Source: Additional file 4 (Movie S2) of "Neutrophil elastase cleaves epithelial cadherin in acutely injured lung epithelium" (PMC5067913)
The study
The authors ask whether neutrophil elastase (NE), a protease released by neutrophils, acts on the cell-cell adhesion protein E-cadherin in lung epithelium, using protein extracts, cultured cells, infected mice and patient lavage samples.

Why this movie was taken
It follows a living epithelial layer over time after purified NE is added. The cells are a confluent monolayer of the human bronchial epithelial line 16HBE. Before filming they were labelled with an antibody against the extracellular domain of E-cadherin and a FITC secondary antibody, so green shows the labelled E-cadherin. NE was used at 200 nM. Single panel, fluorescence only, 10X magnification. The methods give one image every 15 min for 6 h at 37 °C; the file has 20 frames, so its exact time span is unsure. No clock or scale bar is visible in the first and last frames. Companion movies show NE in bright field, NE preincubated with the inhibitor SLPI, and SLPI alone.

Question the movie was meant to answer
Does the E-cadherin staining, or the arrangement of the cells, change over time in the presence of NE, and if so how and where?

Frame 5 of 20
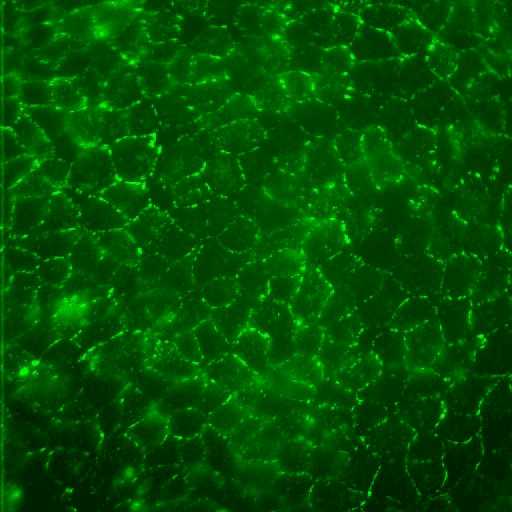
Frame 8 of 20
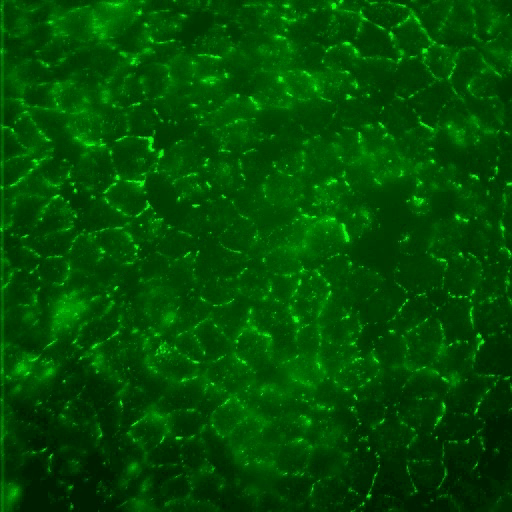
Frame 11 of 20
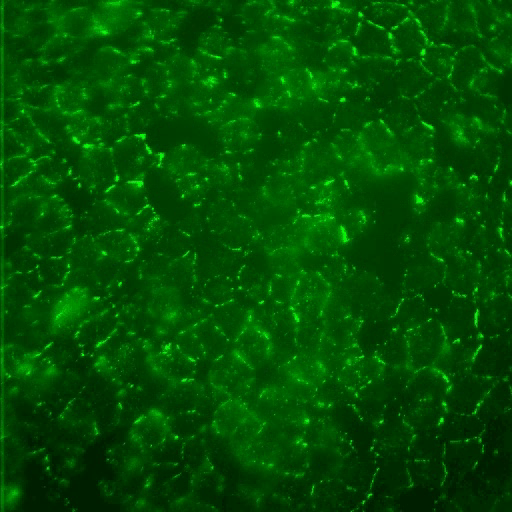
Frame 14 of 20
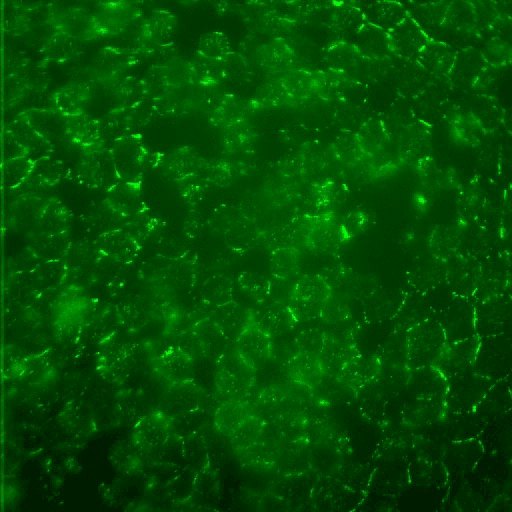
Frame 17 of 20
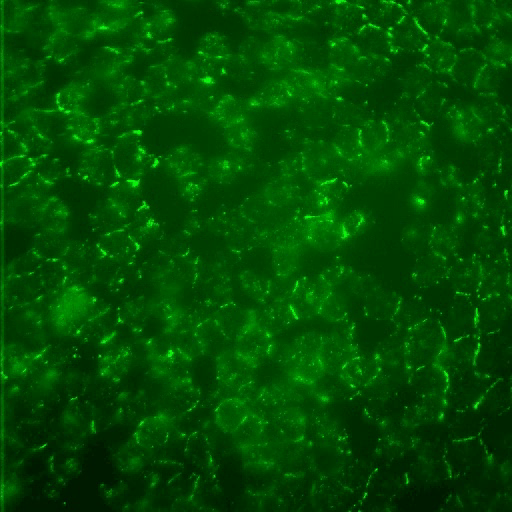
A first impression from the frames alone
Cells separate well before most labelled E-cadherin disappears. Frames show smooth gaps by frame 5 that widen by frame 8, while most borders elsewhere still carry label. The notes put the main fall in label area after frame 13. Known: the antibody reports only ectodomain labelled before filming, and cadherin adhesion depends on cooperative clusters. Inference: adhesion may fail at a threshold, with partial cutting plus actomyosin tension enough to part a contact. Alternatively, another target, such as matrix or desmosomal proteins, fails first and E-cadherin loss follows from separation. These orders would assign different roles to E-cadherin cleavage.

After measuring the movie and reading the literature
Cell gaps open before most label is lost
In one film of a lung cell sheet given a neutrophil protease, holes open while most cell borders elsewhere still carry labelled adhesion protein, but only one of the three holes followed closely kept its own local label through opening, and the cause was not tested.

What decides the claim first: tracing individual contacts in matched focus up to parting, against neighbours that hold, was not achieved for a set of contacts, and local label was conserved at only 1 of 3 gaps followed. The mechanism is untested. What survives is an order across one field.

Neutrophil elastase opens holes early, while most borders elsewhere still carry E-cadherin label. The companion bright-field film is the same field, frame for frame, and shows smooth areas and rounding cells where fluorescence darkens, between about frames 3 and 8. One smooth patch and a rounded cell are there already at frame 1. Two films with the inhibitor SLPI show almost no gaps. No second elastase fluorescence film exists.

Sharp label covers 5.7% of the field at frame 2, 5.35% at frame 10, 4.8% at frame 13 and 3.3% at frame 19; softer even frames exaggerate the late drop. Intensity above the gap floor falls only 14% from frame 8 to 20, with one gap as background, so part of the late loss is blur or redistribution.

At single holes the evidence is split. The left hole kept its core label until opening (5.2, 5.1) and its neighbourhood label afterwards (4.5 to 4.5 by frame 8). Yet a spot followed by hand there lost 42% between frames 3 and 4. The right hole had already fallen to 0.69 of its frame 2 label by frame 5, below the field's 5th percentile of 0.75. The upper hole fell to 0.65 by frame 8, also below the 5th percentile. Around 15 final holes, label started level with elsewhere (3.3 v 3.3) and was similar at frame 5 (2.9 v 3.0), but 14 of 15 had fallen by frame 10 (mean 2.7 v 3.3), with the hole itself included. So local loss before parting is contradicted at one hole and remains likely at two.

Partial cutting under tension, earlier failure of matrix or desmosomes, and contraction all fit. Two antibody layers may also hold cut ectodomains in place; the paper's 6 h blots show almost no intact E-cadherin.

The paper calls label loss and gaps concomitant, with no time course, and concedes that other junction proteins may go first. Fig. 4 is the only figure of this experiment. The nearest other paper opened reports elastase dyshesion, and E-cadherin decline after detachment without elastase. Elastase also degrades fibronectin and desmoglein 1. What is left as new is small: gaps precede bulk label loss in one field.

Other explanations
1. Partial cleavage, then tension parts the contact: about 0.35. For: 50 nM NE fully cuts E-cadherin in extracts in 15 min; G1/G3 lose label early. Against: G2 neighbourhood shows no prior loss.
2. Another target first (matrix, desmosome, other junction proteins) or contraction: about 0.35. For: G2, rounding cells; NE degrades fibronectin and detaches E-cadherin-negative cells; NE cuts desmoglein 1 and occludin. Against: G1/G3 early loss; no marker here.
3. Label is a poor reporter; two antibody layers may cross-link, shield or retain cut ectodomain: about 0.25. For: 6 h blots show near-complete loss of intact E-cadherin (Fig. 2b), while label remains on cells here. Untested.
4. Artefact for the gaps themselves: under 0.05. Drift about 5 px. Sharp label in NE+SLPI 2.89 to 2.72; in SLPI 2.95 to 2.20 at frame 2, then 2.50 at the end. Focus inflates the fall after 13. The frame 1 to 2 brightness jump also occurs in SLPI alone.

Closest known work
Nearest: PMC5067913 (opened), the source: same gaps and label loss described as concurrent, alternative targets conceded. Left as new: only the field-level order, in one field, with 1 of 3 gaps conserving local label.
PMC3514849 (opened, passages): neutrophils or NE cause dyshesion and loss of surface E-cadherin in tumour monolayers by 3 h; E-cadherin also declines within 3 h in cells kept unattached, without elastase. No live per-contact order.
PMC3996324 (opened, passages): NE degrades fibronectin and detaches E-cadherin-negative cells; breast cancer lines.
PMC9114116 (opened, passages): NE cuts desmoglein 1, occludin and E-cadherin; different tissue, no order.
PMC9872031 (opened, passages): NETs open gaps and reduce E-cadherin over 6-18 h, fixed airway cells.
PMC3270554 (abstract only): EGF lowers desmoglein before E-cadherin; same idea of order, other trigger.

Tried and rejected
Bleaching, drift and splicing as causes of gaps. The frame 1-2 jump as released label (SLPI alone shows it). Automated onset timing for ordering (G2 visible at 4, detected about 10). Even-frame decline after 13 (focus). Gap-core decline alone as evidence of cleavage (cells move out of it). Hand-followed puncta as proof that label is conserved (one dropped 42% at opening, one track jumped). Opening at cell meeting points as a rule (clear only at G2).

